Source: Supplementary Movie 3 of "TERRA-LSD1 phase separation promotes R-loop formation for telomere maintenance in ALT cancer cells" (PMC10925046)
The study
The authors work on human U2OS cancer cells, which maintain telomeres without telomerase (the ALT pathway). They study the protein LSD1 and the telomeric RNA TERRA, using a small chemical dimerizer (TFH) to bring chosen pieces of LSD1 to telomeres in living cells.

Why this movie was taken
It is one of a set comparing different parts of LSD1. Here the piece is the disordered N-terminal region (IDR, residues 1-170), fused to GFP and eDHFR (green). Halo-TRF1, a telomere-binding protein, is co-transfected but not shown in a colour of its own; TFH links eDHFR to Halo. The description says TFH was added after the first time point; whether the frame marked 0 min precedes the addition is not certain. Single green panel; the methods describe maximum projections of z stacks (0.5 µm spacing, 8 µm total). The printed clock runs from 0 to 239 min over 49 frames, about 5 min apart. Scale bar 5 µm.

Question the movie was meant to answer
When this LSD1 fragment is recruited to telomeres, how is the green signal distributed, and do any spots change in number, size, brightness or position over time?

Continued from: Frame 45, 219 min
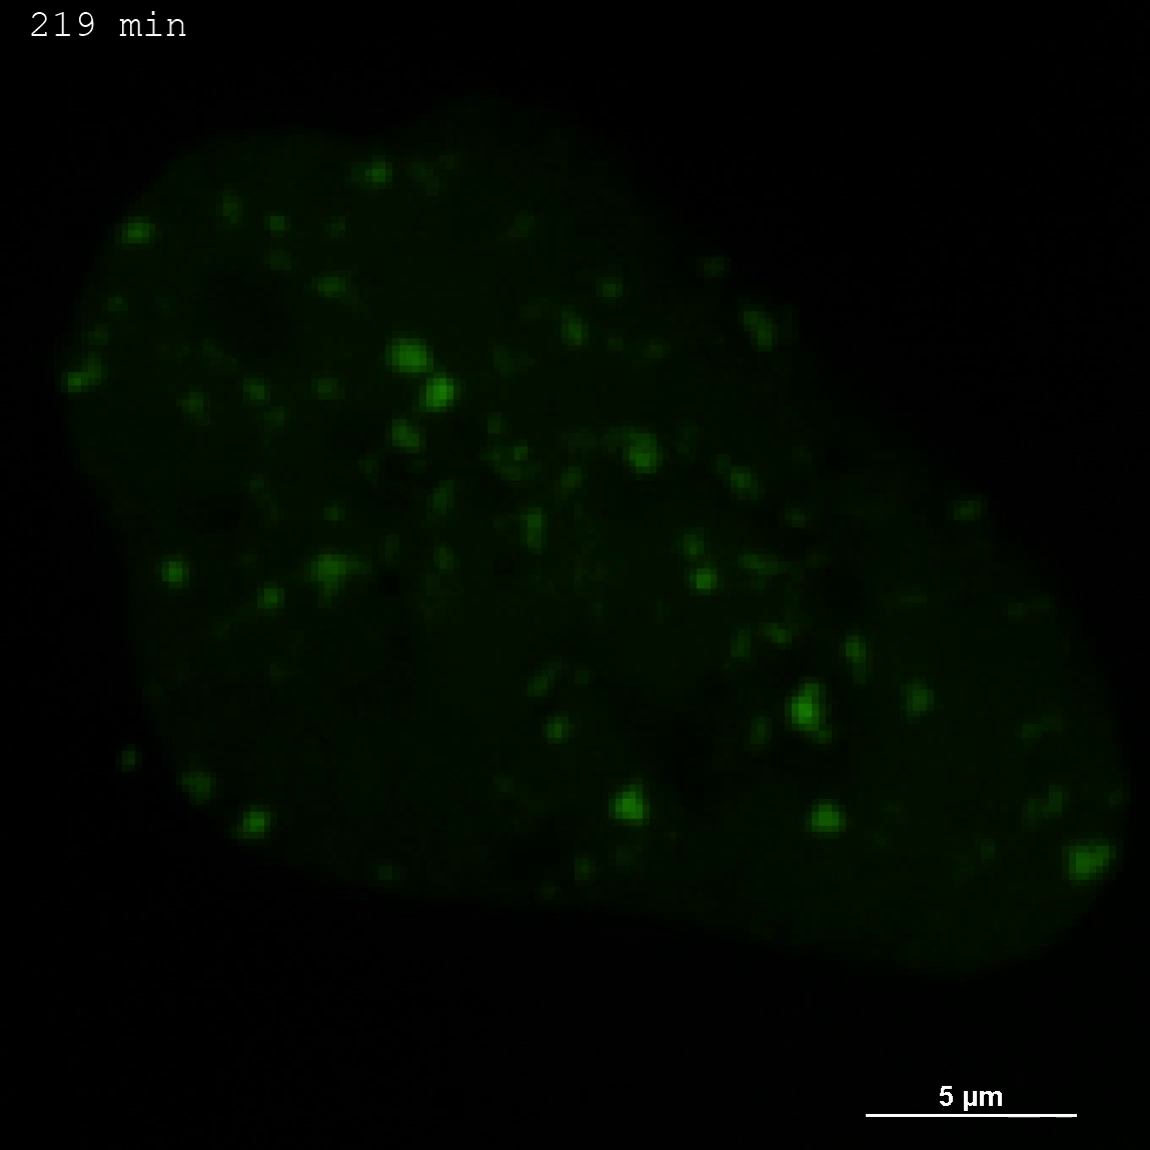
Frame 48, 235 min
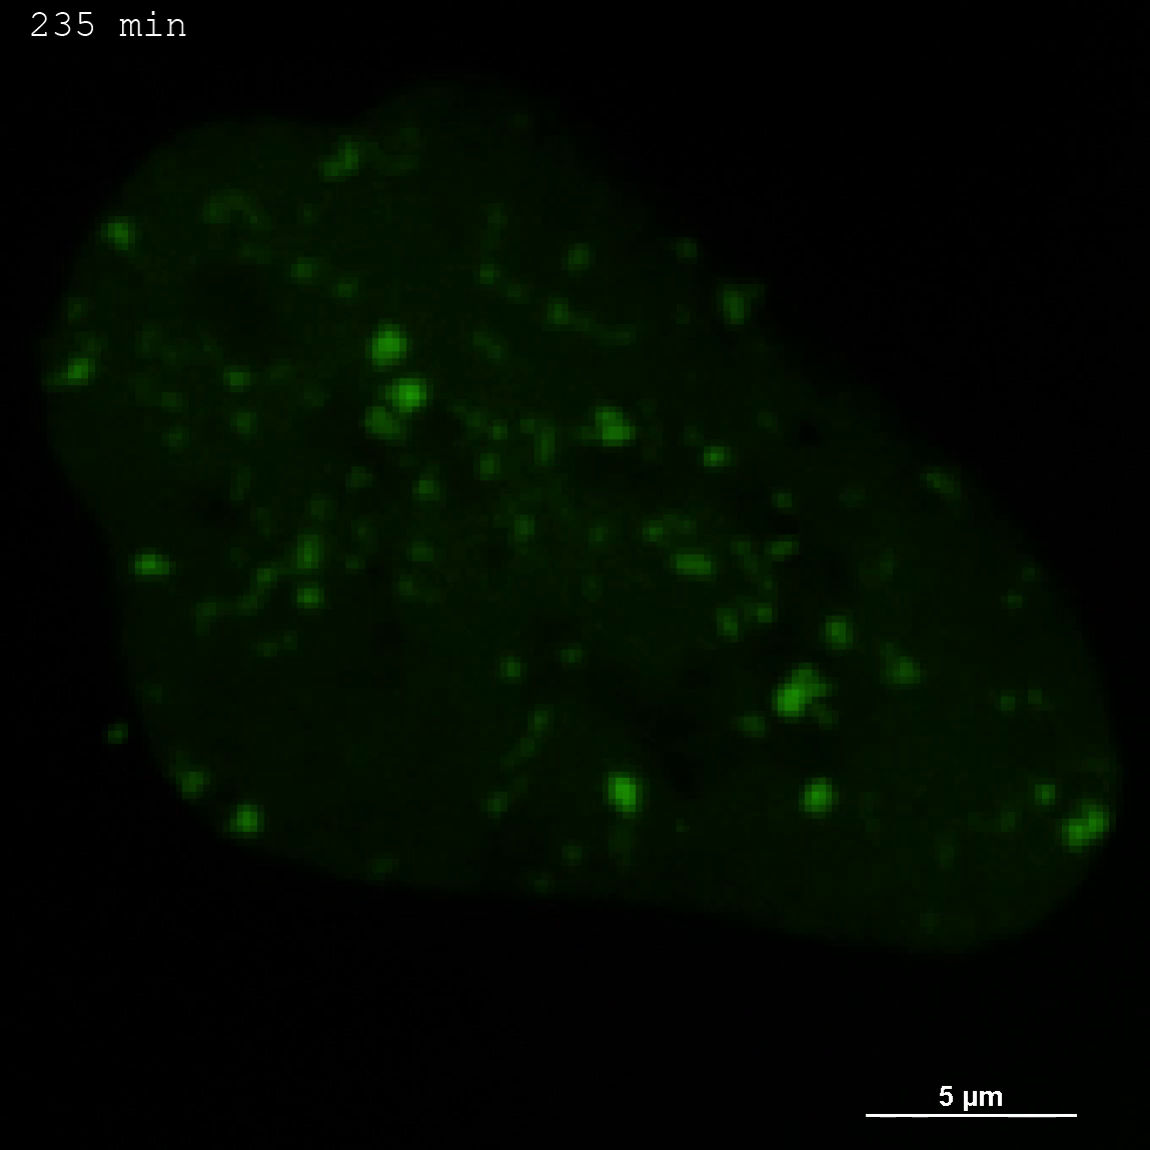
The telomeres keep their longest-lived contacts but show more of their parts, so the compaction I noted at 219 min did not end in full fusion. In the tapered half, the upright body tilts and broadens into a branched wedge, still joined. The tip pair stays in contact, yet two lobes become distinct again by 235 min. This fits telomeres linked by weak LSD1-tail attraction but still tethered to separate stretches of chromatin, although turning in depth would also reveal hidden lobes.

Looser groups open further: the branched body in the cleft-side half gives way to two foci about 1 µm apart with a dim chain beside them. The upper-middle bright pair stays about 1.2 µm apart, as a dimmer third focus comes within about 0.9 µm of one.

The nucleus turns by roughly 1.5°, carrying foci on its straight edge about 0.7 µm. Foci and nucleoplasm brighten together from 224 min, so the dimming at 219 min was probably a focus change, not bleaching, and this recovery does not indicate new recruitment.

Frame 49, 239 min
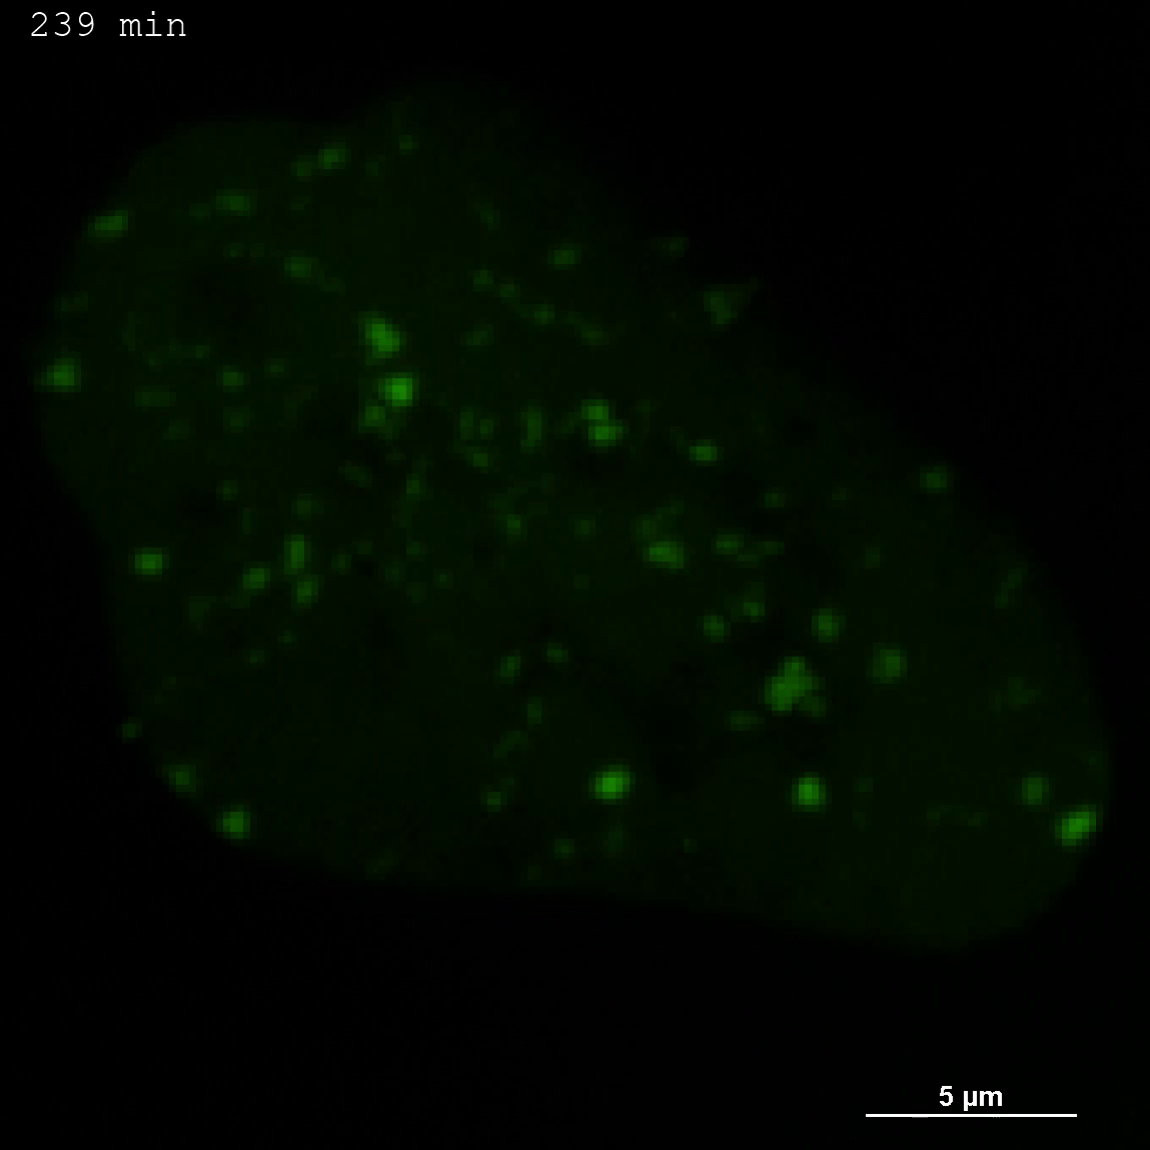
The telomeres end the movie much as they began, as several dozen separate foci carrying the LSD1 tail, with only a few lasting groups. In this last step most foci shift together by about 0.2–0.3 µm, carried by the nucleus, while the body outside moves the opposite way, back toward the margin. Foci and nucleoplasm dim together, as they did briefly at 219 min, so this is probably focus again.

Local contacts still change: a mid-nuclear body resolves into two lobes about 0.5 µm apart, whereas the tip pair draws back into one short, bright bar. The wedge in the tapered half stays joined but irregular, and the upper-middle bright pair remains about 1.3 µm apart.

Over four hours the focal signal never rises: before this last dip it had fallen by about a third, against about a quarter in the nucleoplasm, which suggests bleaching plus some spreading or loss of tail. The tail thus marks these sites, probably telomeres, without pooling them here. That need not be a limit of the tail itself: in a companion cell described as the same experiment, the brighter foci roughly double in brightness and stay compact. This nucleus may simply have gained little tail after 0 min. Weak tail–tail attraction may prolong some contacts, though chance proximity remains possible.

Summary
In this U2OS nucleus, TFH should tether LSD1's disordered tail to TRF1 on telomeres. The tail lacks the catalytic domain, so the movie tests whether it alone can gather telomeres. At 0 min it already marks several dozen foci, probably telomeres, above a weak nucleoplasmic pool, so loading itself is not seen.

The nucleus turns by about 12° in the first 55 min, then only swings back and forth by 1–3° while reshaping, carrying most foci passively. Within it, neighbouring telomeres repeatedly touch, line up and part. One group that was L-shaped at 64 and 75 min opened and re-formed, joined its bright neighbour at 110–115 min, then shed partners and was one bright focus at 149 min. Longer-lasting groups appeared late: in the tapered half and mid-nucleus from about 169 min, and at the tip from 174 min. The mid-nuclear group looked compact at 219 min, but two lobes are visible there at 239 min, and the tapered-half wedge remains irregular. Weak tail–tail attraction may prolong contacts, while chromatin tethering may limit rounding.

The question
The movie answers this partly. The LSD1 tail stays in many separate nuclear foci, with no collapse into a few large, round bodies. Detected number stays near 70–90 but is uncertain, because close foci repeatedly merge and resolve. Sizes change locally, as in the tapered-half wedge at 239 min. Brightness never rises: focal signal is nearly steady to about 90 min, then falls to about two thirds by 235 min, while the nucleoplasm loses about a quarter. Bleaching probably contributes, and the larger focal loss suggests spreading, focus change or some loss of tail. Positions change mainly with the nucleus, plus local jostling.

Companion movies show that recruitment can be seen with this tail: mCherry-tagged tail starts nearly diffuse and forms bright foci within about 50 min, and the brighter foci of a second GFP-tagged cell roughly double. This nucleus shows no such rise, so loading was either complete or TFH-independent at 0 min. Without a clear pre-TFH frame or a TRF1 channel, neither recruitment nor an effect of the tail on telomere contact is proven here.

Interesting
1. Two foci at the lower margin of the cleft-side half start about 1.5 µm apart, close to about 0.9 µm at 10 min and touch at 15 min, yet are about 1.3 µm apart at 25 min and mostly 1.5–2 µm afterwards. They may be telomeres on chromatin anchored to the lamina, able to meet but not to stay together. The reversal is clear, the anchoring a guess; label lamin and TRF1, track in 3D, and deplete lamina tethers.

2. A bright focus near the lower edge carries a fine tail, about 1.5–2 µm long, from about 125 to 184 min. It may be telomeric chromatin stretched toward an anchored partner, or dim foci in a row. Its persistence is clear, its nature unknown; image TRF1 and telomeric DNA at super-resolution.

3. Long-lasting groups stay lobed, and one passed through a ring-like stage at 189 min. They may be linked telomeres surrounding a PML body, or a cluster turning in depth. The persistence is fairly clear, the cause a guess. Image TRF1 and PML in faster 3D, use FRAP, and compare eDHFR without the tail.

4. A fragment-bearing body outside the nucleus reaches its margin at about 45 min, later travels along it, moves off by 219 min and approaches it again at 239 min. It may be a cytoplasmic aggregate, a vesicle or a telomere-containing micronucleus. Its independence is clear, its identity unknown; label DNA, TRF1, lamin and lysosomes.

